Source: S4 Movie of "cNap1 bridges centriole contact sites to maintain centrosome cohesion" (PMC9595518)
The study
The author uses live imaging, expansion microscopy and expression of tagged proteins in cultured human cells to study how the two centrioles of an interphase centrosome are kept close together, and the physical properties of cNap1 (also called CEP250), a protein found at the proximal end of centrioles.

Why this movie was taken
It is part of the description of what cNap1 does when overexpressed. Living human U2OS cells were transfected with a plasmid encoding cNap1 fused to the red fluorescent protein mScarlet-I, then filmed. Red shows the mScarlet-I-cNap1 fusion protein; there is no separate marker for centrosomes, nuclei or cell outlines. Single panel. Each frame is a maximum intensity projection of a confocal stack, 30 min apart, about 33 frames (about 16 h if none are missing). The time between transfection and the first frame is not stated, and no clock is printed. Scale bar 10 µm.

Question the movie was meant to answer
How do the amount and distribution of mScarlet-I-cNap1 in the cell change, if at all, over the hours after transfection?

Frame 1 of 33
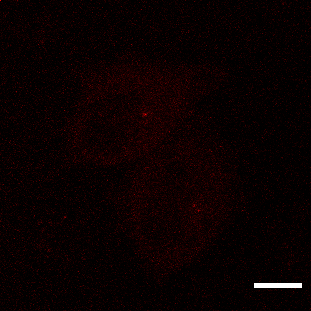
The centrosome of an interphase human cell holds two centrioles, and cNap1, a large, mostly coiled-coil protein, sits at the proximal end of each. Other work shows that it anchors linker proteins such as rootletin, whose fibres help keep the pair together until the kinase Nek2 helps dissolve the linkage before mitosis (PMC9597181). Here U2OS cells make extra cNap1 from a plasmid, so mScarlet-I fluorescence reports how much fusion protein has accumulated and where. The experiment asks what happens as supply grows: whether the centriolar sites fill and the excess stays dispersed, or whether cNap1 enlarges its centriolar deposit or assembles elsewhere.

At this point two neighbouring cells appear to be in an early, low-expression state, with a faint haze of cNap1 through the cytoplasm barely above detector noise. Against it, the upper cell has one compact focus and the lower cell has two weak foci about 1.3 µm apart. Their number and spacing suit centrioles, the upper pair perhaps being too close to resolve, but without a centrosome marker this remains an inference. If correct, the scarce new protein is already being captured at its normal high-affinity sites, and no large assemblies are visible yet.

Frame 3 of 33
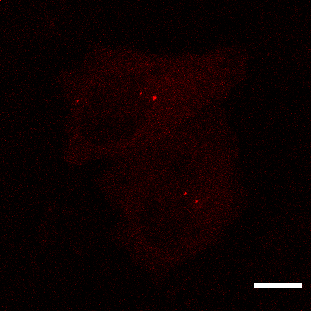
Both cells are making cNap1 faster than they lose it. Over this hour the cytoplasmic haze strengthens until the cell margins stand out, leaving dimmer areas that are probably nuclei, and the existing foci brighten too. The dispersed pool and the captured pool are therefore rising together, with no sign yet that the presumed centriolar sites have saturated.

The upper cell's main focus grows at each step, and by now two weaker foci have appeared, one about 3 µm away and one roughly 16 µm away near the cell edge. The near one could be a separated centriole, but the distant one is hard to explain that way. It may be a first small cNap1 assembly forming in the cytoplasm, though one frame cannot establish that.

In the lower cell the paired foci move from about 1.4 to 2.2 to 3 µm apart in projection. Linked centrioles may be loosening, or the pair may simply be reorienting.

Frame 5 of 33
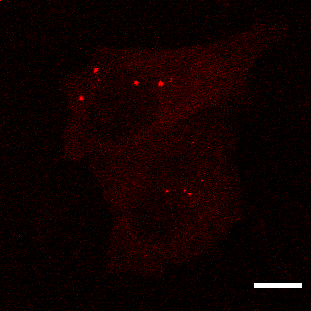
The cells now appear to assemble cNap1 away from the centrosome. In the upper cell, the distant focus near the cell edge persists and grows, which supports the earlier guess that it is a cytoplasmic assembly. A second edge focus appears and within 30 min is as bright as the first. Four bright foci, spread over about 17 µm, are too scattered for one centrosome's centrioles.

The haze is still rising, by roughly a tenth to a fifth over the hour, while the total focus area about triples. New protein therefore enters both pools, and the assemblies are growing disproportionately rather than replacing the dispersed protein. That would fit nucleation above a threshold concentration followed by growth, through either condensation or insoluble aggregation. Two weak perinuclear foci seen midway are absent from those places now; they may have moved, merged or dissolved.

The lower cell lags: it kept only its pair midway, then gained several faint foci. Its presumed pair closes from about 3 to 1.3 µm, if identities hold, so the earlier spreading was not a lasting loss of linkage.

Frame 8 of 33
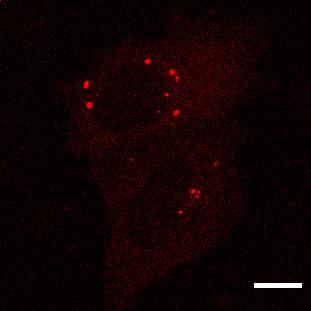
Both cells keep forming new cNap1 assemblies, and some neighbouring ones probably merge. In the upper cell, the main focus becomes a cluster of about four midway and then two, one still irregular. A new focus appears across the dim nuclear area, grows within 30 min while lumpy, then looks more compact. The lower cell's group of six or so shrinks to one brighter focus with two small companions, plus scattered outliers. Fewer but larger foci would fit fusion of condensates, but clumping of sticky solids, movement in depth or exchange through the dispersed pool could look similar at 30 min sampling.

Contact or fusion is not inevitable: the two foci between nucleus and cell edge close from about 6.6 to 3.4 µm, then part to about 4.3 µm, still distinct and growing.

The cytoplasmic haze does not rise and may dip slightly, so assemblies seem to absorb much of the new supply. Centrioles can no longer be picked out by position or brightness alone.

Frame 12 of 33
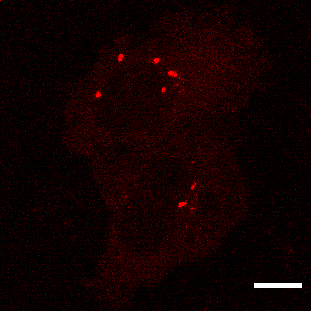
The cells now mostly rearrange and consolidate existing cNap1 assemblies, while the cytoplasmic haze stays roughly level. The two edge assemblies in the upper cell close from about 4.4 to 2.7 µm, then separate to about 9 µm, mostly in the last 30 min if identities hold. They are evidently not tethered, and cytoskeletal forces or cytoplasmic flow probably move them.

Near the nucleus, a large focus disappears in the first 30 min as a smaller one about 4 µm away becomes larger and two-lobed. Merging is possible, but its brightness does not clearly account for both. The neighbouring doublet stays two-lobed for 2 h, about 1 to 1.8 µm apart. That argues against rapid liquid-like coalescence there, unless it is a linked centriole pair.

In the lower cell, scattered foci gather into one compact focus and a smaller companion, then both look elongated. They may be deforming or joining smaller pieces, though movement during the confocal stack could also stretch them.

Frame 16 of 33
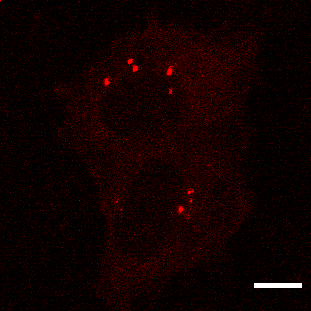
The upper cell is bringing its cNap1 assemblies together, but contact or near-contact does not make them fuse promptly. Two foci close steadily from about 7.5 to 1.6 µm over 90 min, one of them briefly looking two-lobed on the way, then remain distinct at about 1.8 µm 30 min later. Cytoskeletal transport or flow probably carries them along the dim area taken as the nucleus. The long-lived doublet near it now looks like one body, stretched at one time point and compact by the end. Slow coalescence would fit, and would weaken the earlier case against fusion, but rotation could also hide one lobe. Nearby faint specks are lost, perhaps absorbed.

In the lower cell, the main assembly becomes rounder, while its elongated companion resolves into two small foci about 0.8 µm apart, with a third nearby. That companion was therefore probably a close cluster rather than one deformed body. A faint focus also becomes clear on the opposite side of the nucleus, about 13 µm from the main assembly, so this cell may still be starting assemblies far from its cluster. The roughly constant haze suggests that dispersed cNap1 remains near a steady level.

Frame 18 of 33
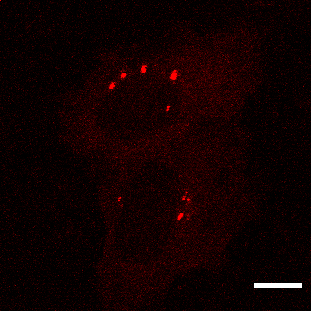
The upper cell separates two cNap1 assemblies that had come close together, so proximity has not committed them to fusion. Their spacing grows from about 1.8 to 3.2 to 4.4 µm, while one approaches the outer assembly, from about 6.6 to 3.7 to 3.2 µm. All three remain distinct, now spread along the upper edge of the dim, probably nuclear area. The cell margin beyond them also appears to draw inward, so cell reshaping as well as cytoskeletal transport may move them. The small neighbour of the main assembly shifts about 3.5 µm across the nuclear projection in the last 30 min, evidently not tightly tethered to it.

The main assembly looks irregular midway and somewhat larger at the end, but growth, fusion with specks and rotation are all possible. In the lower cell, the three small companions rearrange without merging, and the main one becomes elongated again. With the haze roughly steady, cNap1 is mainly being repositioned; slow or hindered coalescence fits better than rapid liquid fusion.

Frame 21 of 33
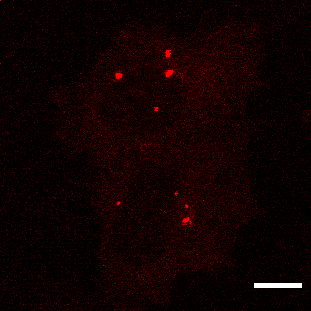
The upper cell provides the clearest evidence so far that cNap1 assemblies can fuse. Its two outermost assemblies, about 3.2 µm apart, are replaced within the first 30 min by one larger, elongated body, which becomes compact over the next hour and stays single. Meeting, joining and rounding up fit viscous, liquid-like condensates better than rigid aggregates, and rounding that is still visible over an hour agrees with slow coalescence. Overlap in depth or loss of one assembly remains possible, but the larger product and its rounding argue against both. Some of the pairs that parted earlier may have approached without touching.

The next assembly closes on the main one from about 6.4 to 4.1 µm, then holds that distance, still separate, as it swings round. The upper cell margin spreads outward again, so reshaping may help move these bodies.

In the lower cell, small companions scatter and regroup, the focus across the nucleus brightens, and the main assembly turns from round to lobed with specks beside it, perhaps early joining. The upper cell's haze slips by about a tenth while the background outside holds, and its assemblies do not gain area to match. Slower synthesis, degradation or bleaching could cause this; no net accumulation is visible here.

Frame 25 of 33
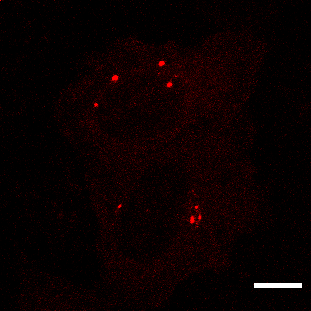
The cells move their cNap1 assemblies in episodes, and proximity again does not ensure fusion. In the upper cell, the main assembly and its nearest large neighbour close from about 4.1 to 3.2 µm, then part to about 4.7 µm without visibly touching. The product of the earlier merger stays single and compact, which supports true fusion over a passing overlap. A small assembly jumps about 7 µm in one 30 min step, pauses for an hour, then jumps again to the side of the probable nucleus. Such stop-and-go travel suggests intermittent motor-driven transport or nuclear rotation. It is briefly two-lobed, perhaps a fusing pair or linked centrioles.

The main assembly looks smaller at the end, but so do the other large ones, and the cell-free background darkens too, so this is dimmer imaging rather than shedding. The upper margin retracts again.

In the lower cell, a focus nears the main assembly, from about 6 to 2.5 µm, and then is no longer separate, but three bodies soon lie within 3 µm, so merging is unproven. A third cell at the lower edge of the field now shows a growing cytoplasmic haze; it is probably starting to express the fusion protein, although spreading into view could add to this. In the two main cells the haze does not rise, and redistribution dominates over net accumulation.

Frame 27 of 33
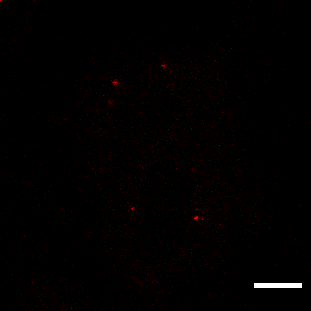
The cells probably have not lost their cNap1 over this hour, although the final 30 min could suggest sudden dissolution. In the first step the background returns to its usual level and the large upper assemblies regain size together, so their shrinkage just before was also an imaging effect. Then assemblies and cytoplasmic haze fade together in both cells, as does the background outside them. Coordinated breakdown or mitotic disassembly would not dim cell-free areas, so a change in imaging, perhaps including focus, is more likely. The upper cell's main assembly is reduced to a barely detectable trace at its expected place, so dispersal cannot be inferred unless it stays missing once signal returns.

Redistribution continues: the small assembly beside the upper nucleus moves inward, closing on its large neighbour from about 6.8 to 5.8 to 4.2 µm. In the lower cell, the isolated focus drifts toward the cluster, whose bodies line up closely and then remain at least partly resolved, so fusion is still unproven.

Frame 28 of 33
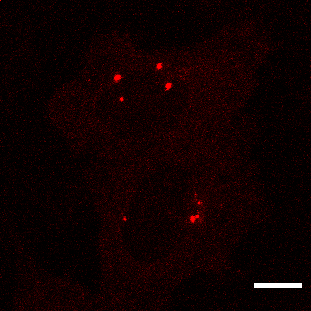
The cells did not dissolve their cNap1 assemblies. Thirty minutes later, assemblies and haze are bright again in both cells, and the upper cell's main assembly is back about 4.6 µm from its nearest large neighbour, close to the earlier 4.8 µm. This supports the imaging explanation for the fade, since dissolution and regrowth would be unlikely to restore a large body in nearly the same arrangement so quickly. The main assembly carries a small projection, perhaps a joining speck or its own deformation.

The small assembly's approach to its large neighbour stalls at about 4.6 µm, and the merged product stays compact. In the lower cell, the isolated focus moves about 2.6 µm, slightly away from the cluster, reversing its earlier drift. The cluster's two closest bodies now touch in projection but remain two-lobed, about 1.1 µm apart, so joining may be under way but is unproven. Fainter foci persist about 3 to 5 µm away. Repositioning without wholesale loss still best describes these cells.

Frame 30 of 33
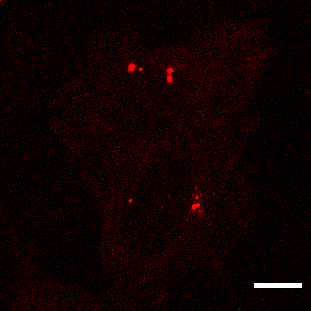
The upper cell is gathering its cNap1 assemblies into two close pairs. The main assembly and its large neighbour close from about 4.6 to 3.7 to 1.7 µm, now almost touching with a narrow dim gap. The small assembly nears the merged product, from about 4.5 to 3.3 to 1.9 µm, while swinging from one side of it to another. These pairs also draw slightly together, which would fit dynein-driven transport toward a common microtubule focus, although cell reshaping could contribute. No fusion has occurred here, and earlier close pairs have parted.

In the lower cell, the touching doublet resolves into two bodies about 1.5 µm apart, then appears as one elongated body 30 min later. If identities hold, the earlier contact was not committed joining, and the new shape may be fusion or overlap. Its isolated focus moves toward the cluster and back, while specks persist around the cluster. The haze slips by about a tenth or slightly more in both cells, while the third cell at the field edge does not dim. Their dispersed cNap1 may therefore be falling, by slower synthesis, degradation or bleaching, as redistribution continues.

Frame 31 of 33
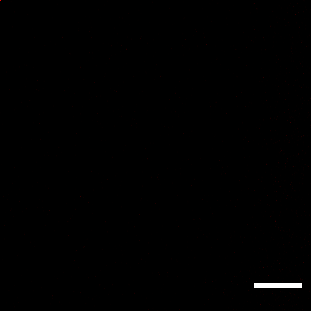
The cells give no readable evidence about cNap1 in this interval, and they probably did not lose it. The large assemblies, the lower cell's small foci and the cytoplasmic haze all become undetectable in both cells within 30 min, and so does the background outside them. The sparse specks that remain follow no cell outline, so this is most likely a failed exposure or lost focus, deeper than the earlier fade.

The biology argues the same way. Dissolving assemblies should release cNap1 into the cytoplasm and strengthen the haze, whereas here the haze vanishes too. Degrading both pools in two cells at once within 30 min is unlikely, and death or detachment of the cells would not by itself darken the cell-free areas.

Whether the upper cell's two close pairs fused, held or parted is therefore unknown, as is the fate of the lower cell's elongated body. Only a return of signal can settle this.

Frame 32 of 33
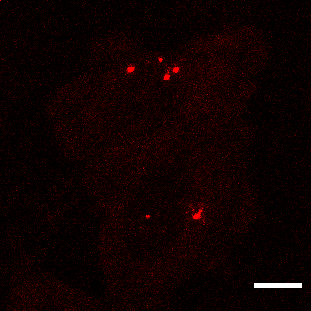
The cells kept their cNap1 through the blank interval. Assemblies and cytoplasmic haze are back in both cells, confirming an imaging failure: real loss would not be reversed so completely within 30 min.

Over the hour since the last readable view, the upper cell completed no visible fusion. It still holds three large assemblies and one small one, the same set as before. Two large bodies, probably the main assembly and its neighbour, lie about 2.4 µm apart rather than 1.7, with faint specks near the gap. The small assembly is now about 6.6 µm from the remaining large body, compared with 1.9 µm if that is the merged product. The suggested gathering toward a common microtubule focus was therefore not sustained; intermittent transport or cell reshaping fits better.

The lower cell retains one irregular main body with a side lobe, nearby specks and an isolated focus about 10 µm away. The lobe could mean incomplete coalescence or overlap. Dispersed and assembled cNap1 still coexist, without evident net loss.

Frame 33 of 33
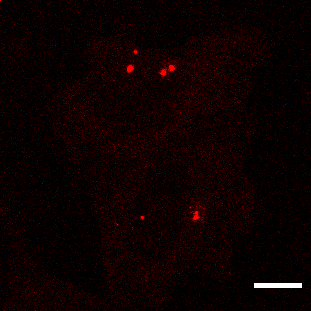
The cells end the movie still repositioning their cNap1 assemblies, with no completed fusion. In the upper cell the small assembly crosses about 5.4 µm, leaving the close pair and coming within about 3.6 µm of the remaining large body, which barely moves. Such selective movement fits intermittent transport of individual assemblies better than reshaping of the whole cell. The close pair narrows slightly, from about 2.4 to 1.9 µm. The specks beside its gap are gone, perhaps absorbed, and one partner is irregular, but a dim gap remains.

In the lower cell the side lobe draws closer to the main body, through slow coalescence or rotation, while the isolated focus drifts about 1.2 µm away. The haze dims in this last step in all three cells, including the one at the field edge, so imaging probably contributes.

Over the movie, cNap1 first rose in both cytoplasm and foci, then formed extra assemblies that partly consolidated into fewer, larger ones. The haze levelled off from about 2 h and later declined, most clearly in the upper cell, while the assemblies kept about the same total area. Slow merging suits viscous condensates that can fuse, though only one merger was convincing and material state was not tested directly.

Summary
CNap1 normally sits at the proximal ends of centrioles, where other work shows that it anchors linker proteins such as rootletin (PMC9597181). At 0 h, two cells hold little mScarlet-I-cNap1: a faint cytoplasmic haze and one or two foci each, probably centrioles capturing scarce protein. By 1 h, haze and foci have risen together. By 2 h, the upper cell has bright foci spread over about 17 µm, too far apart for one centrosome; the lower cell follows more slowly. The haze levels off from about 2 h, while total assembly area keeps climbing until about 3.5 h and then stays about constant as assemblies move, partly consolidate and occasionally arise anew. The clearest merger comes in the upper cell at 8.5–9 h, and the product is compact by 10 h. Afterwards assemblies repeatedly approach and part, probably through intermittent transport and cell reshaping. The haze slowly declines, most clearly in the upper cell, while a third cell at the field edge brightens from about 9 h. The signal losses at 13 and 15 h also affected cell-free background and reversed within 30 min, so they were imaging failures. At 16 h, the upper cell has three large assemblies and one small one; the lower has an irregular body with specks and an isolated focus.

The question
CNap1 rises early in both cytoplasm and foci (frames 1–5), then its distribution shifts from presumed centriolar sites to extra, larger cytoplasmic assemblies (frames 3–8). Some later consolidate, most convincingly between frames 18 and 21. Dispersed protein persists to frame 33, but its signal falls from its peak, by about 40% in the upper cell and 20% in the lower at frame 32. The movie clearly answers how distribution changes but only partly how amount changes. Large foci are clipped at full brightness, maximum projections do not measure total protein, and bleaching could hide continued accumulation. Only two cells are followed in full, with part of a third late on, and centrosomes are unmarked. Rounding after merger suits viscous condensates, but one convincing event does not establish material state. Frames 27 and 31 are uninformative, and frame 25 is partly dimmed.

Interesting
1. The haze levels off while assemblies grow, then declines while their area holds. cNap1 may have a saturation concentration above which excess condenses, but a simple version would hold the haze steady and shrink the assemblies as supply falls. Slowing synthesis, degradation, bleaching or nearly solid assemblies could explain the later decline. Moderate to low confidence; calibrated, unsaturated imaging across cells with different expression, with a bleaching control, would test it.

2. Close assemblies often stay separate, such as the upper cell's pair about 2 µm apart at 14.5–16 h. In another film of the same study, taken every 3 min, touching assemblies join and round up over about 20 min to an hour, so contact lasting this long would normally be expected to show. These may never touch, have gel-like surfaces, or contain anchored centrioles. The persistence is clear, the cause uncertain. Faster imaging with a centriole marker, plus photobleaching recovery, would separate these possibilities.

3. Single assemblies move several micrometres in 30 min while neighbours barely shift, and the lower cell keeps specks around its main body. Motors may carry assemblies along microtubules, perhaps toward the centrosome. Low confidence, because cell reshaping and nuclear rotation also move them. Nocodazole or dynein inhibition, with microtubule and nuclear labels, would test this.

